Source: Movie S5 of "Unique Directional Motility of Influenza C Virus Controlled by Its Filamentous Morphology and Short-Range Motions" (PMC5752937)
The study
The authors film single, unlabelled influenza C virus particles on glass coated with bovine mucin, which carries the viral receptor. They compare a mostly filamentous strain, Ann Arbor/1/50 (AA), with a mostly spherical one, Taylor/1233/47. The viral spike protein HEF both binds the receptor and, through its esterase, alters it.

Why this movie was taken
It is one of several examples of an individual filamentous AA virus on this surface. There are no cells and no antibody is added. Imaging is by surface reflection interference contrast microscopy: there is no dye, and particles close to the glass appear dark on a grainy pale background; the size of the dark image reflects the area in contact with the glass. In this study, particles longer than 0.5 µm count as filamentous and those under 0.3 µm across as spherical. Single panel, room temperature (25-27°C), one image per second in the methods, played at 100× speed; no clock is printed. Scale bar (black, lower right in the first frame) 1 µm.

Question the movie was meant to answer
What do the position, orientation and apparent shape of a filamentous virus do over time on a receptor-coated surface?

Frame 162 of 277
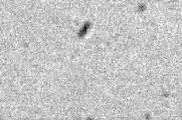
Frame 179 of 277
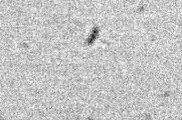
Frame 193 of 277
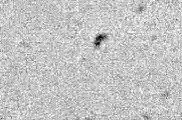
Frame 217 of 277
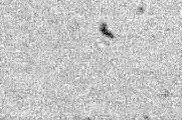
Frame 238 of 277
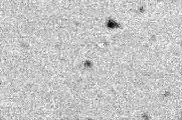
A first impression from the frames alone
After each loss of contact the filament restarts away from its own track, so the direction cue outlasts the contact. Seen: after the lift (144-152) it leaves to the side opposite its earlier path, although its heading has changed from upward to downward. After the swing (213-217) and after reopening (239-253) it again leaves away from ground already covered. I see no point at which it re-enters an older part of its track. Established: HEF's esterase destroys the receptor. Inference: the cue for direction is stored in the mucin, not in the virus's own rotation, because rolling momentum or a fixed polarity on the virus should be lost or scrambled by lifting and folding. Three restarts are few; even three coin flips would agree by chance one time in eight.

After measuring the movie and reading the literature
Virus filament restarts forward after flapping over
In all three restarts of one filament-shaped influenza C virus it moved off its own trail after partly lifting and flopping down, once with its trailing flank now leading, but each restart was also roughly forward, so the movie cannot say whether the used-up surface or simple persistence set the direction.

A filamentous influenza C virus crawls broadside over mucin. In this movie it partly lifts, swings or folds three times and sets off again. Is its direction held in the surface or in the virus?

First, what counts against the claim. In 7 of 7 scored AA restarts, three here and four in S3 and S4, the fresh side is also the side the virus was already heading for. Surface memory and plain persistence therefore predict the same thing, and the restart count cannot choose between them. One S4 restart hardly moves sideways in 15 s.

What is seen: 3 of 3 restarts here leave visited ground, by 7-8 px (about a third of a micrometre) in 15 s; the headings change by about 50-65°. A fixed speck shows no drift. Two statements by the first reader fail. Contact is never fully lost: a dark foot keeps 26-55% of the usual signal. And the virus does re-enter its track: landing from the swing, 18-29% of its footprint lies on ground first covered at least 30 s earlier; it walks off within about ten seconds.

One event is more telling. In the swing the upper-right foot stays within a few pixels while the free end passes from lower left to upper left. In the virus's own frame the heading goes from 100° to 262°, so the trailing flank now leads. The sign is stable across windows, frames and thresholds, but it is 1 of 1 decidable events at one frame per second, and assumes that the foot is the same end, the convention the authors use for Taylor flapping (Fig. 5). It speaks against a fixed polarity or rolling sense in this virus, not against persistence.

A short Taylor filament scores 6-8 of 14-15 (p 0.017 to 0.051), with poor tracking; in its three conflict events, two go to the fresh side and one does not.

Receptor depletion is my best guess at about 50%, with persistence at about 35%; cause is untested, as receptors were not imaged and no restart was scored under esterase block. The mechanism and the flopping turns are the source paper's own. I did not find restart scoring or the flank reversal there. The nearest contrasting work has influenza A filaments moving away from their NA-rich pole. Deciding tests: restarts in which the trail and the old heading disagree, a labelled end, faster frames, and a receptor probe on the trail.

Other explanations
1. Heading persistence in the lab frame, through the retained foot or a local mucin bias: about 35%. For: same prediction in 7 of 7 AA events; turns here are about 50-65°. Against: no common drift; the brief landing on old ground was reversed. Not excluded.
2. Cue fixed on the virion (spike polarity or one rolling handedness): about 10%. For: influenza A filaments move away from their NA-rich pole (PMC6516830). Against: the flank reversal, 1 of 1 decidable; the paper's J-shape argument against one-way rolling. If the filament rolled about its long axis during the flop, or both ends let go between frames, this test fails.
3. Chance: about 5%. 7 of 7 would be 0.8% if independent, which they are not.
4. Artefact: unlikely here (stable speck, several thresholds and windows); tracker swaps may inflate randomness in S8.

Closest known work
Nearest: PMC5752937 (the source; opened). Same movie, receptor-memory mechanism and flapping turns. Left as new: restart scoring, the brief landing on old ground, one flank reversal.
PMC6516830 (opened, passages): influenza A filaments move persistently away from their NA-rich pole, leaving a cleaved trail seen by lectin. Same: directed, receptor-destroying motion. Differs: the cue is on the virion; no restart after flapping in the passages read.
PMC10891099 (opened, passages): a protease bead biased towards unvisited substrate. Same principle, synthetic.
PMC6107293 (opened, passages): NA-dependent rolling of influenza A and receptor clearing, by ensemble measurement.
PMC10214370 (opened, passages): no directional bias of influenza A on a shallow receptor gradient; counts against easy gradient sensing.
PMC5366856 (opened, passages): influenza A random walk.

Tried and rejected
Restart count as a test of surface memory: fails, since persistence predicts the same side in 7 of 7 AA events. Drift: rejected. Duplicate frames: none. Full detachment: rejected. "Never re-enters its track": rejected at frame 215. Body-frame test on the S4 stand-up (357-377): undecidable, almost no sideways motion before it. On the lift and the fold: landing end not identifiable. A first script failed on syntax and was rerun as a check.

